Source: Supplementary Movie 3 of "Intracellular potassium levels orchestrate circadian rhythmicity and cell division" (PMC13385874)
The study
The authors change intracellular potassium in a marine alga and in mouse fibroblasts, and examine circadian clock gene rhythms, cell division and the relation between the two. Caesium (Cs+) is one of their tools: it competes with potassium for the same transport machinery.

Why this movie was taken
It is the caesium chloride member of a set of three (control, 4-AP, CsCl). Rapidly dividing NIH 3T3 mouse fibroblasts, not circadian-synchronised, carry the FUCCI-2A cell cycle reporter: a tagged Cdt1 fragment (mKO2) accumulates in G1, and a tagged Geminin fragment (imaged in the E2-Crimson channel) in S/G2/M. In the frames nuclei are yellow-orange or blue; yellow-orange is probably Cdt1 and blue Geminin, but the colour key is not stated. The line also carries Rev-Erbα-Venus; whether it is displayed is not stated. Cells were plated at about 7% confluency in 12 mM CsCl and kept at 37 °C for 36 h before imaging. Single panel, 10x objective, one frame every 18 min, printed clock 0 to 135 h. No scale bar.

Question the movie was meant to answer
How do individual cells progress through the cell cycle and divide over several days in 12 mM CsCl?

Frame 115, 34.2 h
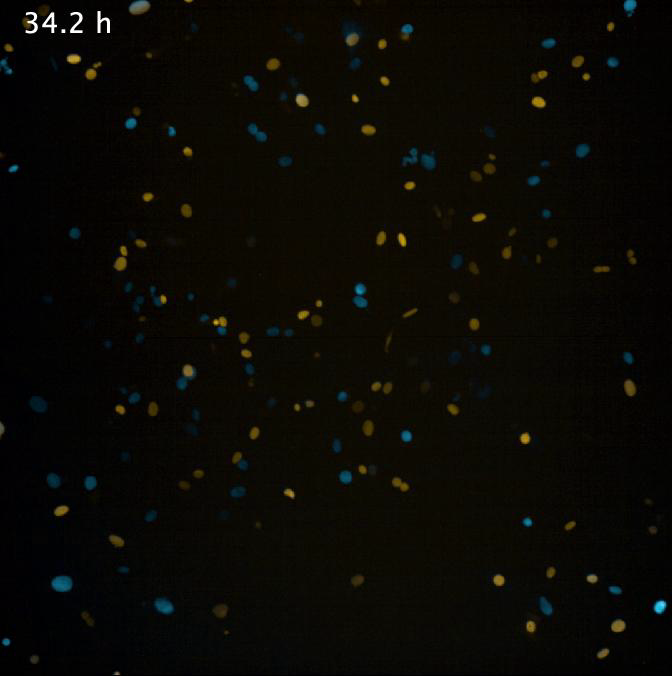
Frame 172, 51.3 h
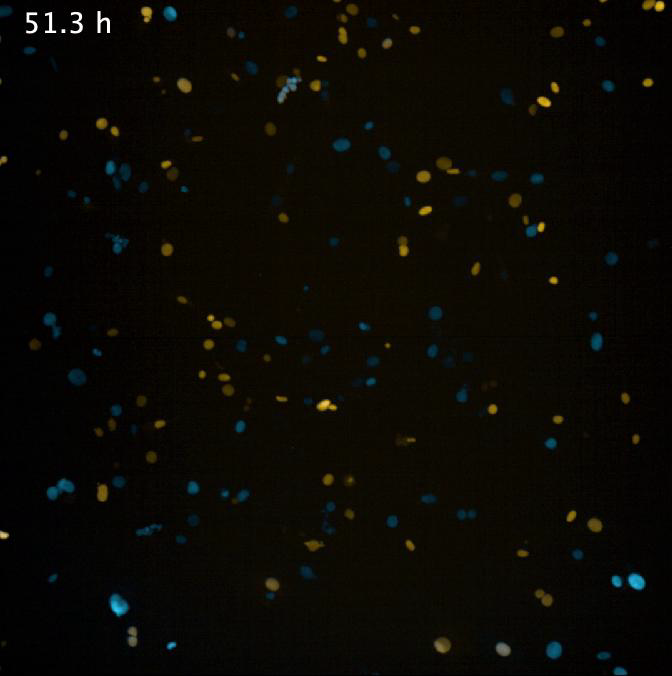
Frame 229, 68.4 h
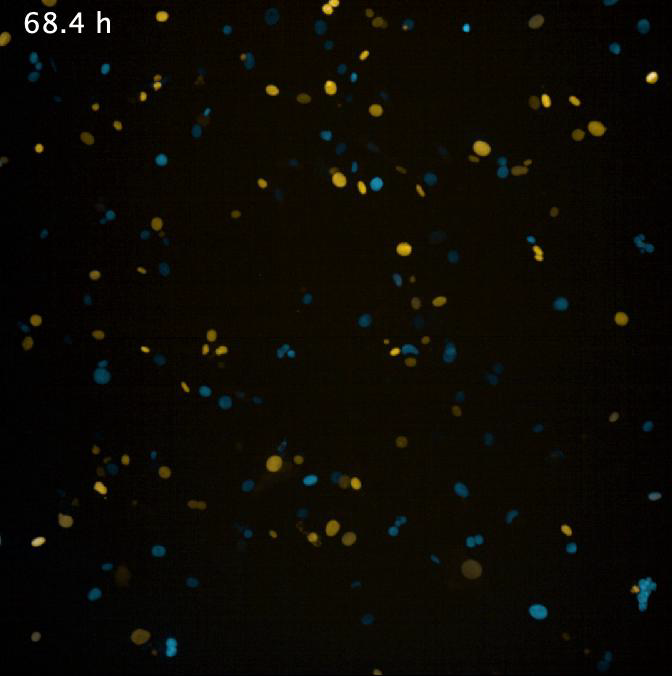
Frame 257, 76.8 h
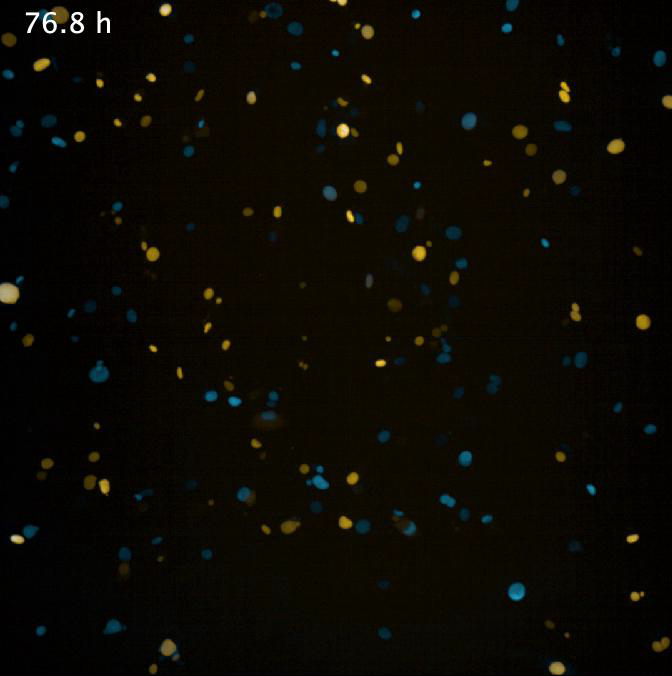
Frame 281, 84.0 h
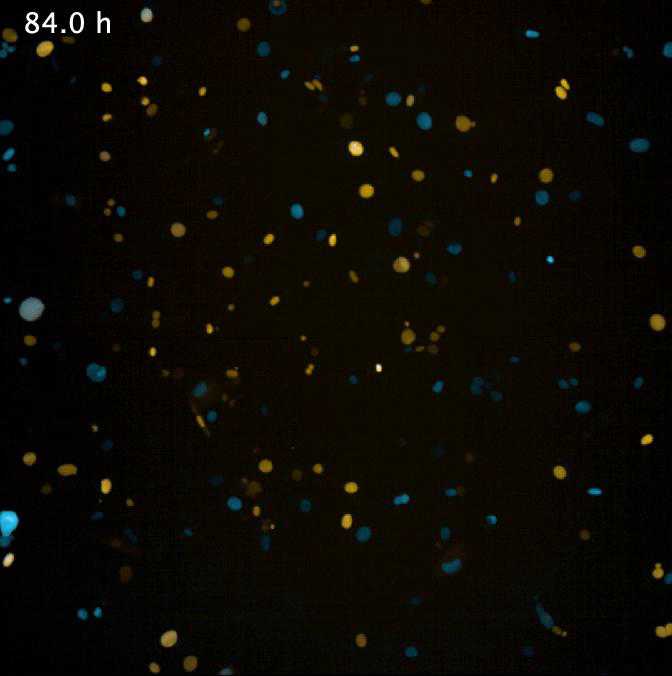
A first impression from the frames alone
One cell appears to stay in the Geminin state for about 100 h and still breaks up in a mitosis-like event. Frames: in the close-ups a large Cdt1 nucleus (11.4-19.2 h) turns pale/mixed at 23.1 h and carries Geminin by 27.0 h. It can then be followed along a smooth, slow path in every sampled panel as one enlarged Geminin nucleus to 127.8 h. The notes record it whole at 130.5 h, lobed at 130.8 h and nearly clear by 132.3 h. The notes described parts of this separately and never joined them. Knowledge: Geminin persistence means APC/C stays off, and S/G2/M normally lasts hours. Inference: Cs+ may hold some cells in S/G2 for days, perhaps with growth or under-replication, without permanently blocking mitotic entry. The fault would then not lie only in completing mitosis.

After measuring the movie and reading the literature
A cell held before division for 107 hours
In caesium, one mouse fibroblast kept its "preparing to divide" marker for about 107 hours while its nucleus grew, then rounded up, broke into lobes and lost the marker; it is the longest of 226 such periods followed in a population where this stage is slow in general.

A fibroblast normally carries Geminin from the start of DNA replication to mitosis, several hours to about half a day. The first reader proposed that one cell in 12 mM CsCl carried it for about 100 h and then broke up as if dividing. The pixels confirm that for this one cell, 1 of 226 onsets followed. Why it happened is untested: S cannot be told from G2, and DNA content and damage are unknown.

The large nucleus loses Cdt1 at about 24 h and has no Cdt1 episode until 130.5 h; red stays at or below 11% of blue. Geminin rises about threefold. An independent tracker finds the same run as the longest in the field. The small body that leans on it does not swap with it. At 127.5 h the nucleus becomes a smooth disc for about 3 h, then lobed, and loses Geminin in about 1.5 h. Mitotic entry is the natural reading, but two daughters are not seen, and death is a 30% rival.

Sampled panels hid one complication that counts against an unbroken interphase. At 32-33 h the nuclear signal spread into a dim patch and re-formed within about 1.2 h, as the touching neighbour broke up. It returned about seven times faster than it had accumulated, so re-import is likelier than resynthesis. Envelope rupture, aborted mitosis or an overlap effect cannot be separated. Even with an abort, about 97 h of Geminin remain.

The field is slow in general: lower-bound medians are 19.8 h in CsCl, 8.7 h in 4-AP and 4.8 h in control. Most CsCl tracks end by loss, and there is one field per condition, so these are not effect sizes. Nine of 226 CsCl runs reached 48 h; I accept four. Three of those ended in a break-up after about 107, 57 and 47 h; the fourth was still blue at 81 h. In 4-AP, 4 of 331 reached 48 h, so this is not special to Cs+. The control could be followed for 66 h only and gave 0 of 1,595 at 36 h.

The paper reports longer cycles and about 40% arrested cells but no phase of arrest, and its two-cycle rule excludes this cell from the period plot. Prolonged G2 followed by abnormal mitosis is known with Fucci from Vpr, and Kv10.1 loss delays G2/M. This is a real, extreme case of a known kind.

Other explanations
1. Identity swap or tracking error, about 4%: against it, two trackers and direct views; weakest point is the 19 px jump at 425-426, where one nucleus leaves and an equally bright one appears with no other candidate.
2. The 32 h event was an aborted mitosis, so the period is about 8 h plus 97 h, about 20%: for, dispersal and re-forming; against, no rounding, no Cdt1, and Geminin returned at about 3,200 units/h against 460 units/h in normal accumulation before it (about seven times faster), which fits dispersal and re-import better than destruction and resynthesis. Other readings of that event: transient envelope rupture about 45%; overlap or local focus effect from the dividing neighbour plus compression about 35%.
3. Dead nucleus or faulty reporter, about 5%: against, earlier Cdt1 cycle was correct, the nucleus moved, grew and cleared Geminin quickly at the end.
4. The end is death rather than mitosis, about 30%: for, no two daughters and small remnants here, and fragmentation without clear daughters in the other two broken-up long cells; against, a 3 h smooth-disc stage first and a pale yellow body afterwards.
5. Pre-existing polyploid or damaged cell, not caused by CsCl, about 35% as a contributing cause: for, it was large in G1, and giant nuclei exist in the control from frame 1; against, a small nucleus also ran 81 h.

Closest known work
Nearest: PMC3899331 (opened): Vpr in HeLa/Fucci2, G2 prolonged at least 24 h, then long mitotic rounding, abnormal mitosis, death, or yellow-to-red change without division. Same sequence and reporter family; different cause and cell, 72 h recording. Left as new: a potassium-related treatment, mouse fibroblasts, and a single run of about 107 h.
PMC13385874 (opened; source): longer cycles and arrested fraction; does not say that cells can be held in S/G2 and still leave it.
PMC7564071 (opened): loss of Kv10.1 delays G2/M in HeLa with partial DNA-damage checkpoint activation; no multi-day cells, no Cs+.
PMC4202296 (opened): FUCCI measure of a lengthened Geminin phase after irradiation; controls under 15 h.
PMC3344859 (abstract only): death routes after Cdc7 depletion with Fucci.
Caesium searches: no direct match in ten-result lists, which is weak evidence of absence.

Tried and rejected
Splice or frozen frames: no scene jump; one frame pair is nearly a repeat (minimum difference 0.61). Field-wide dimming at frames 108-111: most other left-side tiles change little, although a few fall because a bright cell leaves the field or a nucleus fades. Size as the explanation of long runs: weak in CsCl, absent in 4-AP. Five of nine long CsCl runs not accepted (dim, crowded). My first estimate that Geminin returned five times faster was replaced by a same-aperture measurement (about seven times). A transient halo around a second Geminin-positive cell at frames 61-67 was seen and not pursued. Control after frame 260 not segmented because of crowding.

